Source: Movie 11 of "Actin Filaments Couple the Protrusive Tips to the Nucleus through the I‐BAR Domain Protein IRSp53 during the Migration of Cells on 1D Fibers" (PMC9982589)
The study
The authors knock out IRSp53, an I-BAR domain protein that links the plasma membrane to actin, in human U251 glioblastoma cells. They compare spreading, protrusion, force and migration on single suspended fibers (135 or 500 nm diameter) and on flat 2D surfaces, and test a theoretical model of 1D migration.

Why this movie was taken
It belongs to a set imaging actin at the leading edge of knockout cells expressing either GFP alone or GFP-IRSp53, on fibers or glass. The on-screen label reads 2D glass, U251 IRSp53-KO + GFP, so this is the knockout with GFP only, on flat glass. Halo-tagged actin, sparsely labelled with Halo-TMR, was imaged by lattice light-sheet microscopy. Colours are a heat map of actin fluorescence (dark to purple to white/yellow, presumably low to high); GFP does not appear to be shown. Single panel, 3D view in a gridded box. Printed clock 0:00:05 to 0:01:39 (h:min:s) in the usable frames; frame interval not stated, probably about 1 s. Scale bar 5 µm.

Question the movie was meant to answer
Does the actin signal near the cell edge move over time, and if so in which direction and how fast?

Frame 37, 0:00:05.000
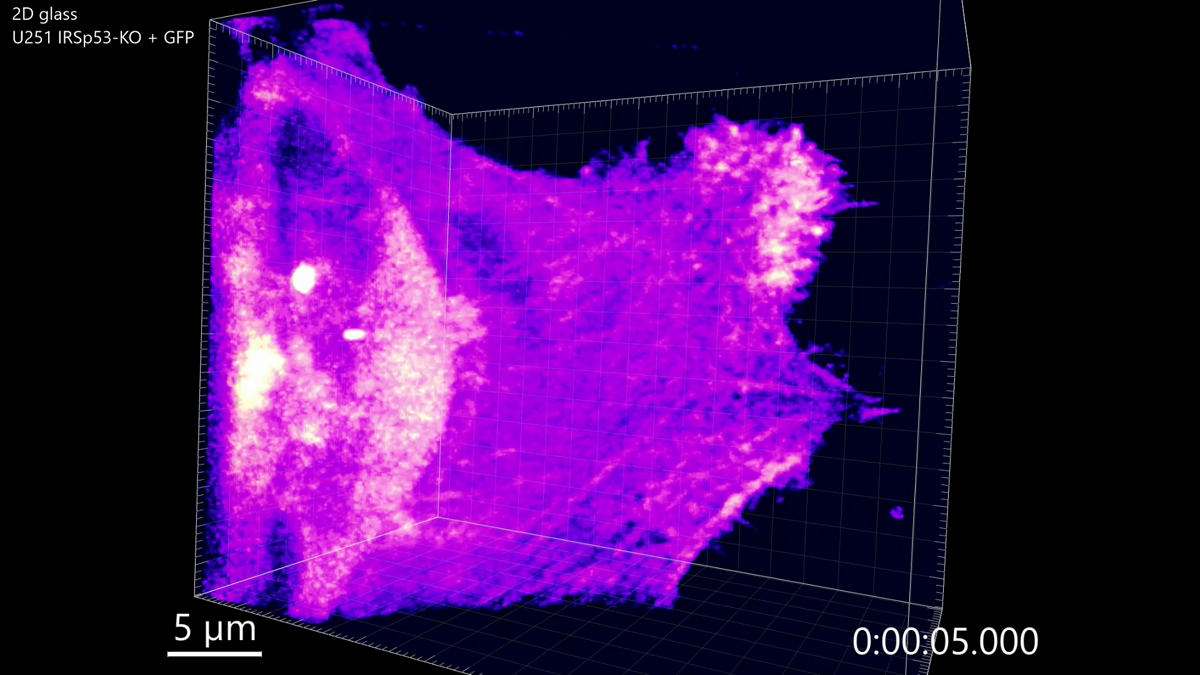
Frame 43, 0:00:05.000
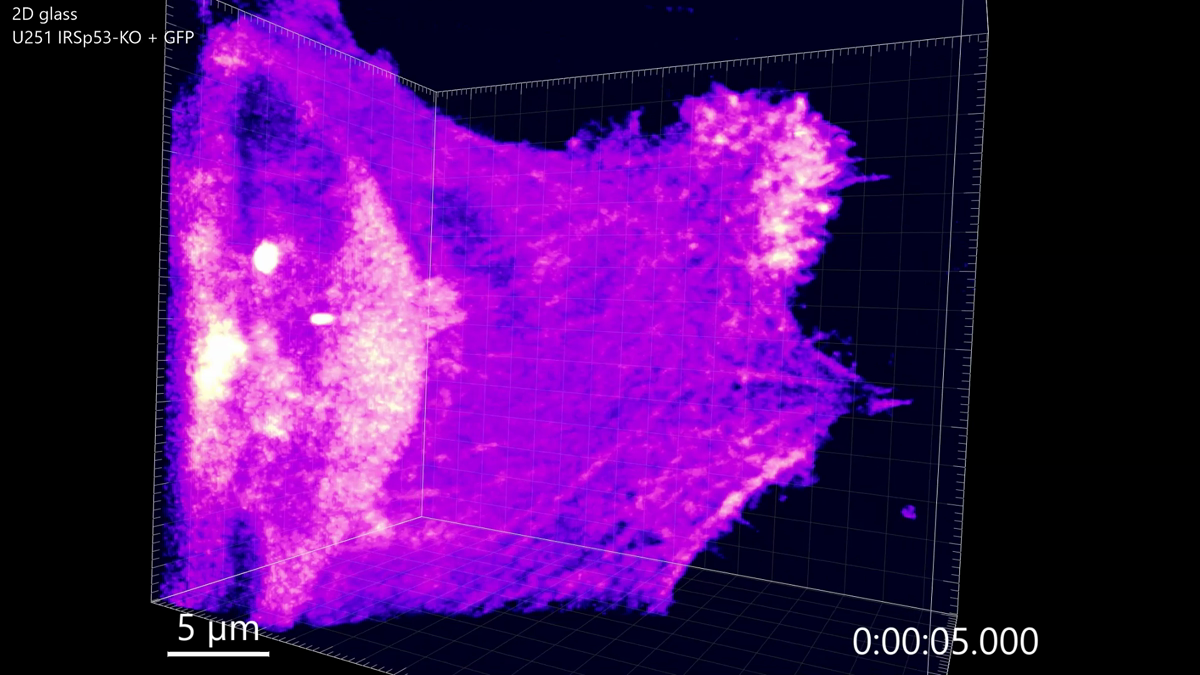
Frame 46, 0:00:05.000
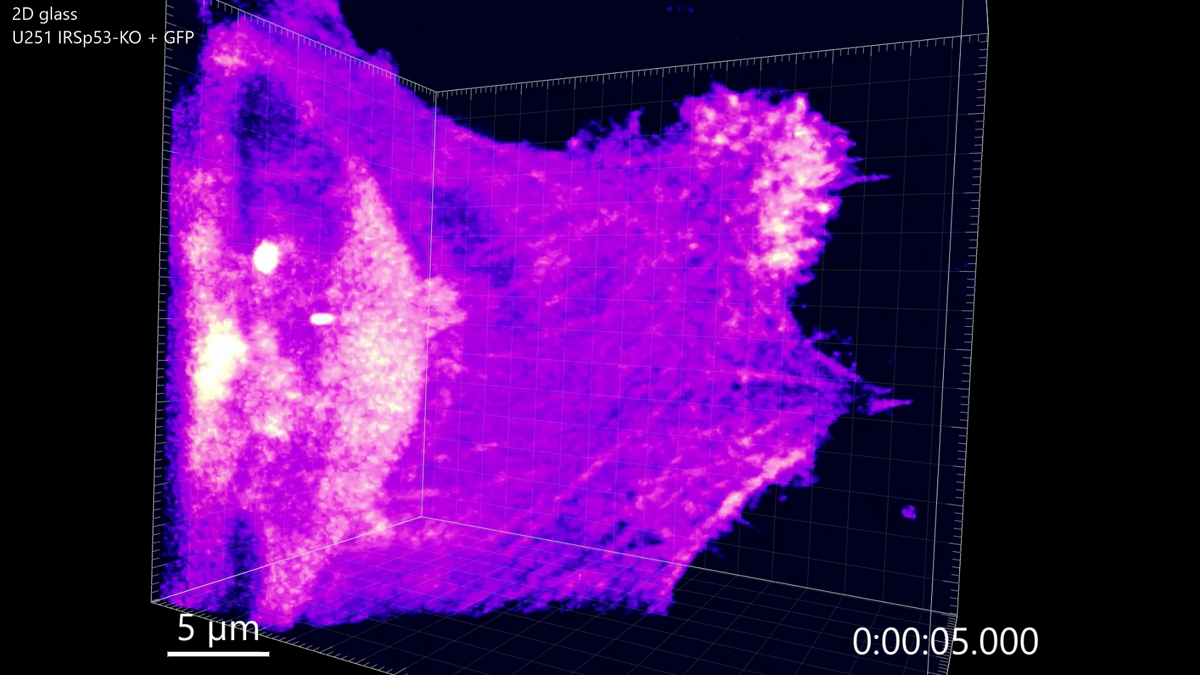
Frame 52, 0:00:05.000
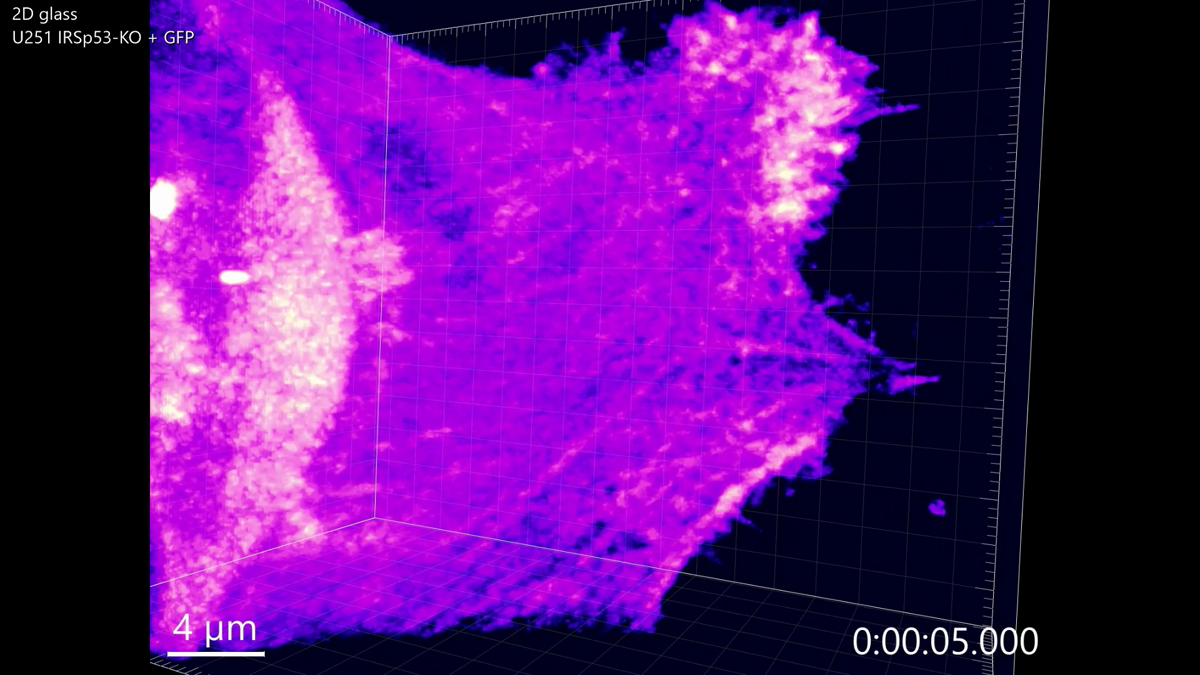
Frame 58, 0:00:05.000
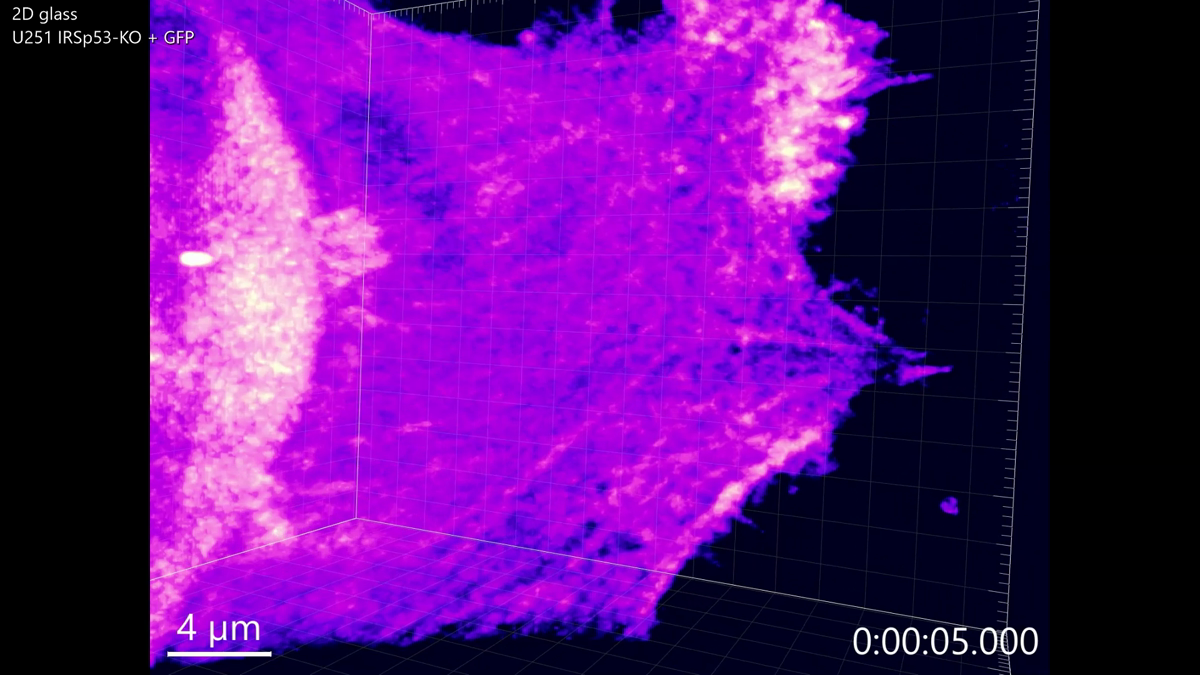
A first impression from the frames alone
A single actin-rich lobe grows several-fold in about 90 s, far behind the leading edge. Seen: a small patch at the body's foot reorganises by about 15 s, widens from about 29 s, becomes one of the brightest structures in the cell by about 67 s and is largest near 95-98 s. The earlier summary measured about 4-5 µm² rising to about 28 µm². Its place relative to the lamella and cap hardly changes, so it grows in place. Turning the view uncovers some of it, but most growth comes while the view is almost steady. Known: dorsal ruffles, macropinocytic cups, cortical actin patches and recovering blebs can grow on this time scale. Inference: without IRSp53, actin assembly may be poorly confined to the edge, allowing a large ectopic site. The background mentions only leading-edge actin, so this structure is unexplained.

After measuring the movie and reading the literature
Flat actin patch spreads under the cell body
In the one knockout cell available on glass, one bright actin patch at the foot of the cell body grew about threefold in 50 seconds and lay level with the thin sheet in front of it; what it is remains inferred, and nothing tested links it to loss of IRSp53.

What could not be tested comes first. There is one event in one knockout cell. No second knockout cell on glass exists in the set, and the only rescued cell on glass has little lamella, so the proposed link to IRSp53 has no test. Which membrane face the actin sits on, and whether it is newly polymerised, cannot be read from a coloured projection.

The patch itself is real. At the foot of the cell body a faint ring-like actin structure stays about 5 µm² until about 27 s, then fills in and reaches about 28 µm² at 96 s. The turning view explains part of the early change, because the cell-body edge recedes on screen until about 44 s. It does not explain the rest: from about 26 to 76 s the box corner drifts about 0.2 µm (weak matches) while area in a fixed region rises from 5.5 to 15.4 µm² and the lamella control stays flat. Later the cell-body edge moves towards the patch while the patch still enlarges. First and last frames share a camera pose, and 5.4 µm² is newly bright there. Another region inside the cell-body projection gains 6.1 µm², so this is not the cell's only change.

The camera turn gives height. With the clock stopped, five patch regions move 0±1 px relative to the lamella at 99 s, while the lower cell-body edge moves 54-57 px; at 5 s the patch moves about 1 px and that edge 10-11 px. The upper edge showed no usable shift. So the patch is level with the lamella and the lower cell body overhangs. This argues against a bleb or tall ruffle, not against a low one. An affine fit that put the patch below the lamella was a registration error.

Its borders advance on average 1.0-1.7 µm/min, unevenly: the tip falls back before 47 s and the upper border nearly stops after 44 s. Ventral actin waves in U2OS move at 1.61±1.06 µm/min, and expanding ventral rosettes occur in 14% of parental MDA-MB-231 cells. I favour such a basal front at about 45%. Against it, the patch grows in place and no travel or decay is seen. A foot of a second, brighter cell (25%) and a low dorsal ruffle (20%) remain open.

Comparable structures are reported without IRSp53 removal, so the mutation is not needed to explain it. The paper measures only edge flow, shows what looks like another cell in Figure 8C, and does not mention the patch in the text or supplement searched. The result is a probable new case of a known kind, of modest interest.

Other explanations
Foot or lamellipodium of a second, brighter, taller cell over a dim cell's lamella: about 25%. For: abrupt brightness and height step; patch stays joined to that edge; Figure 8C GFP shows a bright cell beside dim ones. Against: the dim cell's own edge clusters are as bright; only one outline is evident. Test needed: a membrane or second cell label. If true, the site is an ordinary leading edge.
Low dorsal ruffle or macropinocytic cup: about 20%. For: ring-like start, time scale. Against: 0±1 px parallax, which limits height but not face; a low ruffle, or one brightest at its base, passes.
Bleb filling with actin: about 5%. Against: no measurable height, stripes.
Turning view alone: under 5% for the whole effect; contributes before about 44 s.
Actin misplaced because IRSp53 is absent: untested (1 knockout cell, 0 comparable rescued or wild-type cells). Prior reports point the other way for podosomes (PMC3608619, abstract).

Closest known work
Nearest opened: PMC3206032 (passages). Ventral F-actin waves, spontaneous, in 60% of U2OS cells, independent of the cell edge, area over 1.5 µm², mean speed 1.61±1.06 µm/min, lifetime 1-15 min by definition. Same: site away from edge, size class, speed. Differs: ventral face, Arp3 and integrin shown there; waves travel; other cell line; IRSp53 intact.
PMC4370635 (opened, passages): ventral F-actin rosettes expanding outward, about 50% of ARF6-hyperactive and 14% of parental MDA-MB-231 cells. Differs: clear ring, known driver.
Abstracts only: PMC8355319, PMC8042924 (lattice light-sheet of dorsal ruffles and macropinosomes), PMC3080874, PMC5481797 (circular dorsal ruffles), PMC3608619 (IRSp53 and podosomes).
Left as new: one possible case in an IRSp53-knockout glioma cell, and its height read from the movie's own camera turn.

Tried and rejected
Point tracking through frames 33-57 failed on the cell body and partly on the patch; only 5 of 39 cell-body points survived a shorter range, and there the patch (2.3 px) matched adjacent lamella (2.1 px). Affine registration put the patch at -13 px at 99 s, apparently below the lamella, and failed at 5 s (rms 8.6 px); nearby lamella shared part of the offset and the homography removed it, so that claim was dropped. SIFT unavailable. Same-pose search finds the patch but also other changes as large, so it is not specific. Two runs of the check were not possible after the 40-call limit: no further measurement was added on review.

